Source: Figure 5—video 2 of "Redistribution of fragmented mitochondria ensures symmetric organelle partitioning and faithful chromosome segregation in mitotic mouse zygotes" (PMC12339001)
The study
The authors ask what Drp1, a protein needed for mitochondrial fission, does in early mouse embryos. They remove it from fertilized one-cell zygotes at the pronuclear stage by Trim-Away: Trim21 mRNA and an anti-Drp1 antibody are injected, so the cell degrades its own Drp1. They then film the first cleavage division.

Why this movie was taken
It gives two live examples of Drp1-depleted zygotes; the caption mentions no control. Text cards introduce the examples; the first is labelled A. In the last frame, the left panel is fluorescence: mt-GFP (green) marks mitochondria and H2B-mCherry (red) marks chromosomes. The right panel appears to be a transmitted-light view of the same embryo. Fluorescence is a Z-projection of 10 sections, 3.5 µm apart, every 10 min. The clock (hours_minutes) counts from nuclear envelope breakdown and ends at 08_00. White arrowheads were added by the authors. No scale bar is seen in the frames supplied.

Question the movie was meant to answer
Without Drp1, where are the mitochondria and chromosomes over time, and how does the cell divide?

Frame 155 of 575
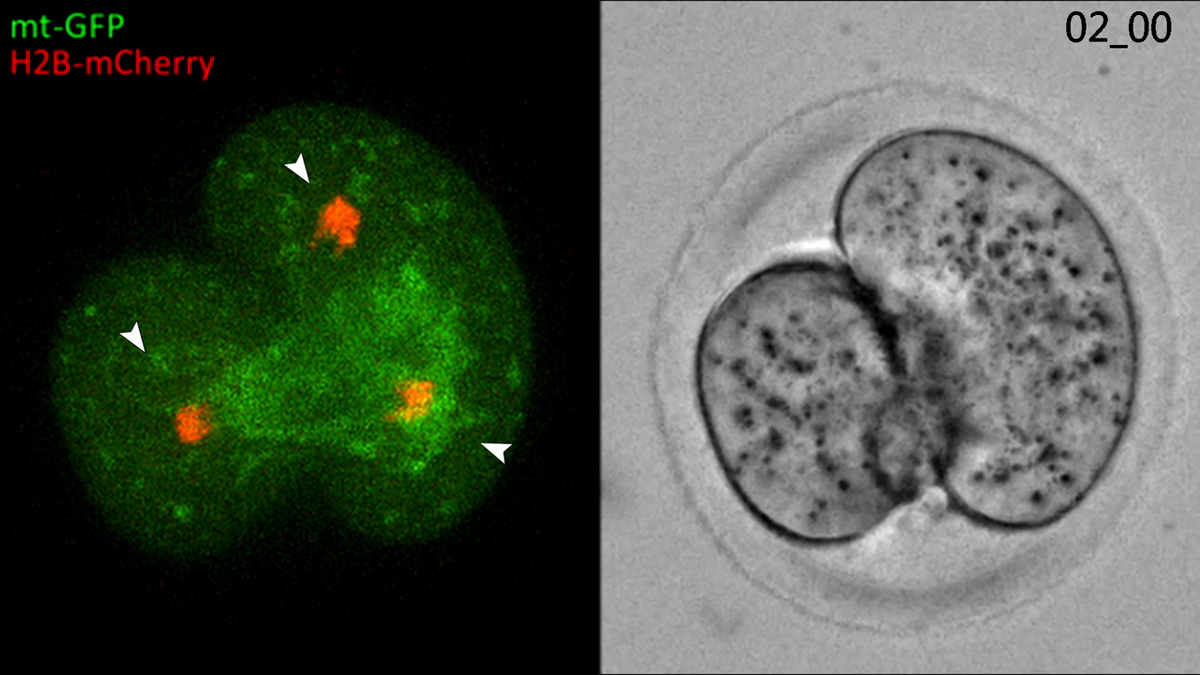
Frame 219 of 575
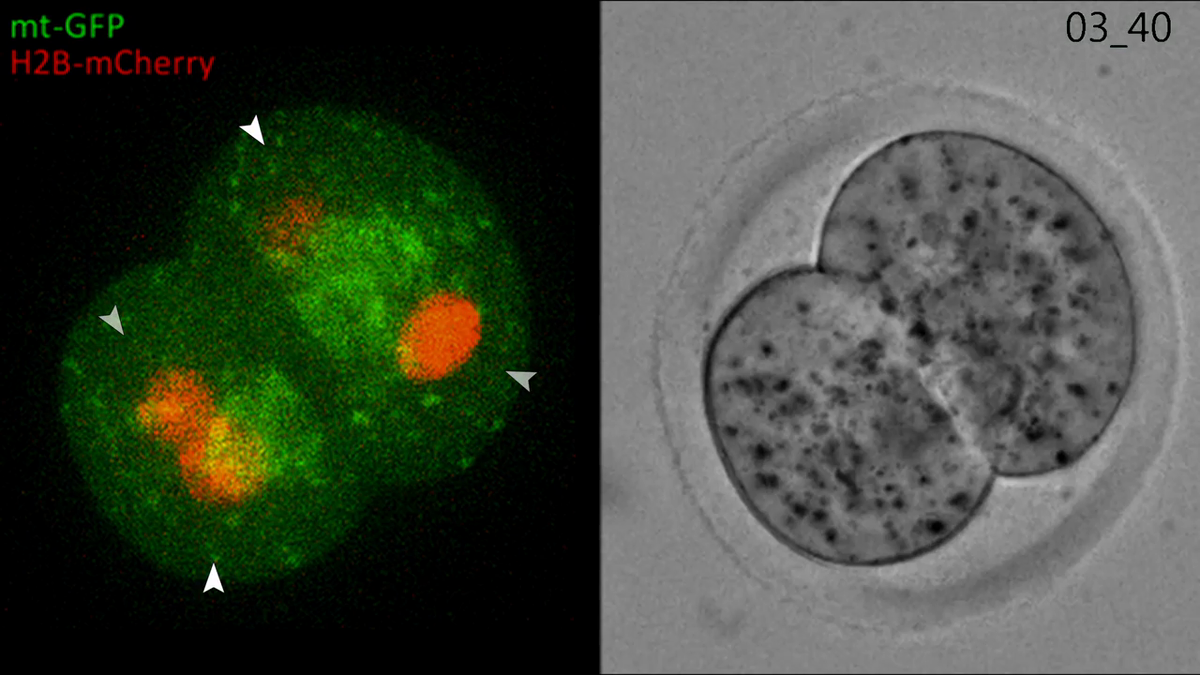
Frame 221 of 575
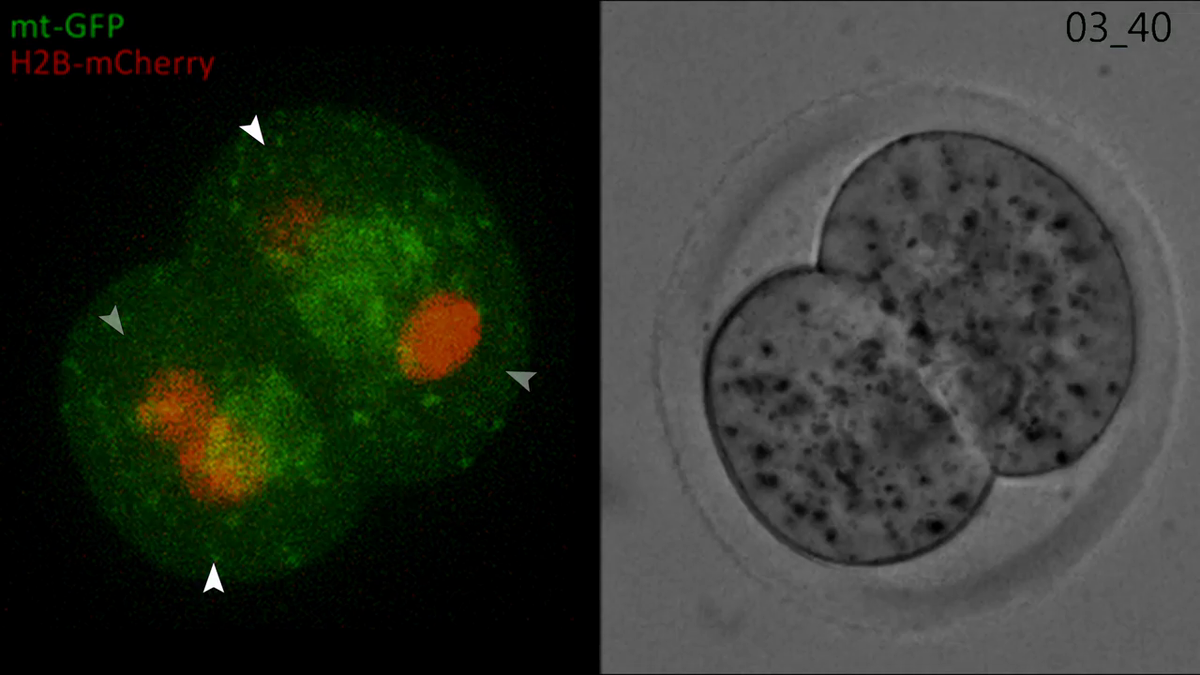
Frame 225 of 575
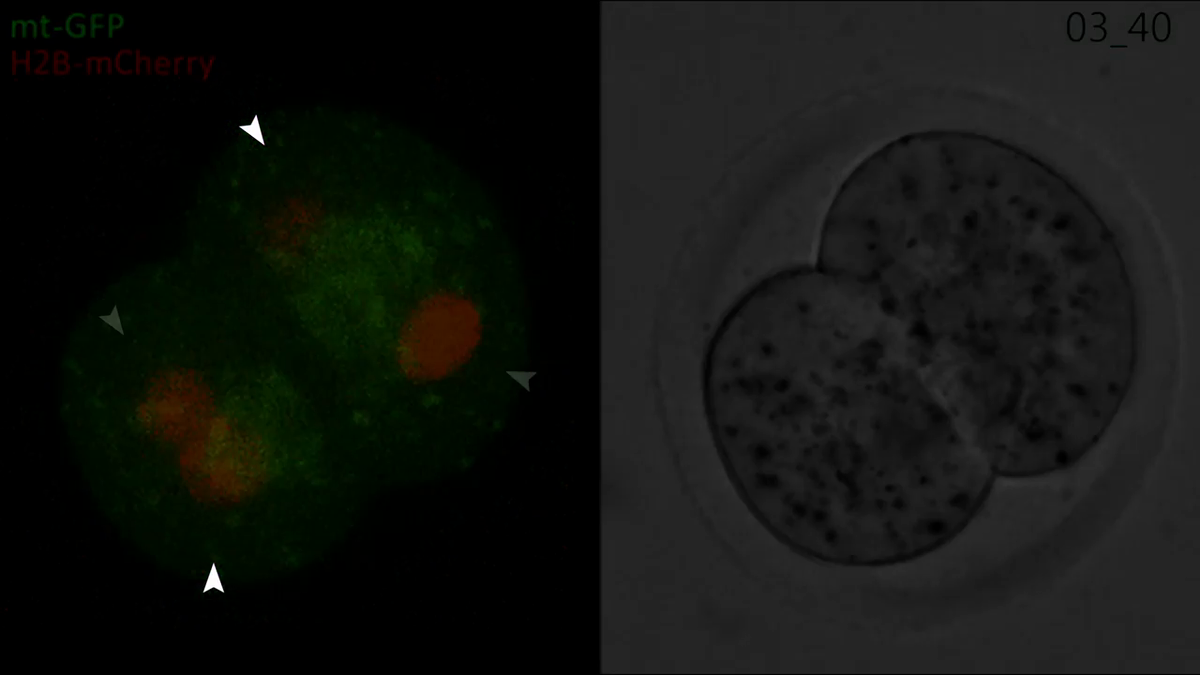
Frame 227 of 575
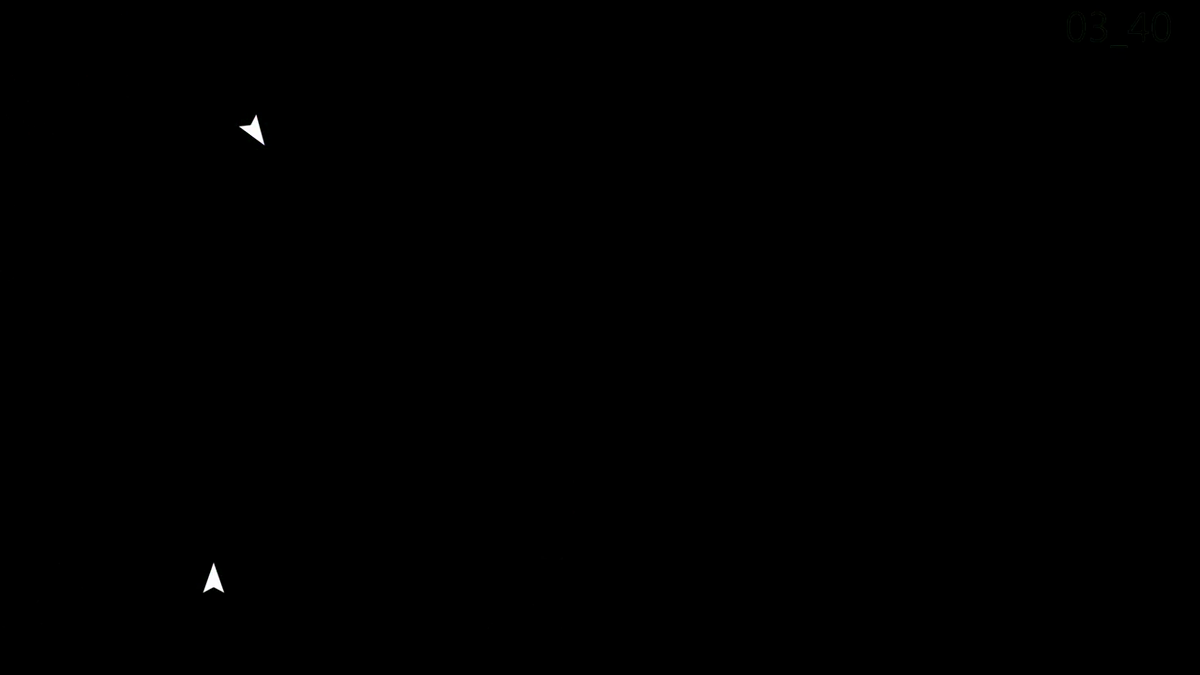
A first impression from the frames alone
A straight mitochondrial bridge at anaphase links the two sets whose furrow survives. Seen: at 02_00 mt-GFP forms thin, straight strands spanning from near the left set to the lower-right set, across the cleft that persists; no similar straight link joins the upper and lower-right sets, between which a later furrow forms and then regresses. Known: mitochondria can associate with spindle microtubules, and stable furrows normally need a midzone. Inference: the strands may reveal an anaphase midzone, making the left and lower-right sets sisters and the failed furrow non-sister. They could instead be mitochondria stretched by cell shape change.

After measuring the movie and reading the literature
Mitochondrial bridge is probably the clump being cut
In one abnormal dividing mouse egg, a band of mitochondria briefly crosses the lasting cleft, and it is probably the mitochondrial mass beside the spindle being cut in two rather than a marker of the spindle's middle, although chromosome positions suggest that the cleft which later closed up lay between non-sister chromosome sets.

What is missing comes first: no movie here labels microtubules together with these chromosome sets, so a midzone can be neither shown nor excluded, and why one furrow lasts and another regresses is untested. Everything below on example A rests on one embryo.

A mouse zygote normally builds two spindles, one per parental genome, that align before anaphase. Without Drp1, clumped mitochondria lie between them and they often divide separately (source paper). The first reader saw a straight mitochondrial strand across the lasting cleft of example A and asked whether it marks an anaphase midzone, and hence sister chromosomes.

The bridge is real but brief. In one displayed time point, 02_00, a tapered mitochondrial mass crosses the cleft between the left and lower-right sets; by the next displayed time, 02_20, it is cut into two lumps. Its lower margin looks straight, but two tests did not rank it above other linear features, and the ridge search missed a weak planted strand. The upper and lower-right sets do lack a thin straight link, yet a brighter, broader mass joins them.

The midzone reading is weak. On the left-to-lower-right line, mitochondrial signal dips and rises on both sides. The paper's control staining shows mitochondria enclosing the anaphase spindle, leaving its interior empty, and pinched at telophase. In its live Drp1-depleted example a clump beside the spindle is cut. In Figure 5 video 1, with all four sets visible, the bridge runs between the two spindles, and both sister axes (2 of 2) are dim. So there a bridge at a lasting furrow did not identify sisters. Against this, the control movie's axis is not dim in projection, and the sister axes in Figure 5 video 1 are brighter on one side only.

The sister inference has better support from chromosomes. The upper-to-lower-right axis runs almost along the lower metaphase plate, so these sets are unlikely to be sisters, whereas the left-to-lower-right axis is within about 5 degrees of the plate's normal. A fourth set appears later in the left blastomere. Two pairings fit equally; under either, the lasting cleft parts sisters and the regressing furrow non-sisters. Example B is consistent only if its tentative tracking holds.

The paper already reports extra furrows collapsing in 10 of 24 multi-furrow zygotes; 14 did not, which speaks against a strict rule. Furrows between neighbouring spindles are known elsewhere. This is a modest new case of a known kind.

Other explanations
1. Strands are mitochondria on midzone microtubules (about 10%). For: the ridge runs roughly along the L-LR axis. Against: green is low on the axis; mitochondria surround rather than fill control spindles; both sister axes in Fig 5 video 1 are dim. Untested: no tubulin here.
2. Passive stretching by shape change, unrelated to a spindle outline (about 15%; overlaps the best explanation). For: the bridge exists only while the furrow ingresses, and the strand is no stronger than other linear features. Against: raised signal on both sides of the L-LR axis.
3. Noise or projection: the broad bridge is real; the thin strand as a distinct object is not established.
4. L and LR are not sisters (about 45%): the two pairings tie, and L2 fits the lower plate better than L does (15 against 35 px).
5. The U|LR furrow regressed because it lacked a midzone: untested. Against a strict rule: the source reports that 10 of 24 multi-furrow zygotes collapsed, so 14 of 24 did not, and Fig 5E has a class of lasting three-blastomere embryos with one binucleate cell. The paper does not say which of those furrows were non-sister.

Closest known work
Nearest: PMC12339001 (opened, source). Same embryo, bridge visible, dual spindles and furrow collapse reported. Left as new: only the inference that the collapsing furrow in this embryo lies between non-sister sets.
PMC3749163 (opened, passages): mitochondria are recruited to the furrow in mammalian cytokinesis by microtubules, also in multipolar divisions. Same: mitochondria at a furrow. Differs: cultured cells, no comparison of lasting and regressing furrows in dual-spindle zygotes in what I read.
PMC9528162 (opened, passages): private parental spindles and multipolar first division in bovine zygotes; it cites mouse spindle non-alignment giving binucleate or multipolar outcomes. Differs: genome haplotypes, not mitochondria.
PMC7349700 (opened, passages): in multinucleate Dictyostelium, furrows enter aster-free spaces whether or not bridged by a spindle. Same: furrows without a spindle between. Differs: organism, context.
Not opened, abstracts only: PMC9016623 (furrows in multinucleate Dictyostelium), PMC8563290 (dual spindles in bovine zygotes). Reichmann 2018, not opened, is cited by the source for misaligned dual spindles giving binucleate two-cell embryos.

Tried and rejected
The strand as a uniquely straight structure: neither the ridge search nor the structure tensor singled it out, and the search missed a planted 15% strand. No mitochondrial link between U and LR: rejected, that link is thick and brighter. Fixing sisters by midpoint geometry: the two pairings tie. Finding the fourth set at 02_00 in residual red: no clear signal in the left blastomere; residual maxima at 02_00-02_40 lie at the drawn arrowheads. Raised signal on both sides of sister axes in Fig 5 video 1: not found, one side only. A dim sister axis in the control movie: not found. Fig 3 video 1: only viewed, no axis profile. The Myo19 and ER movies were not opened.

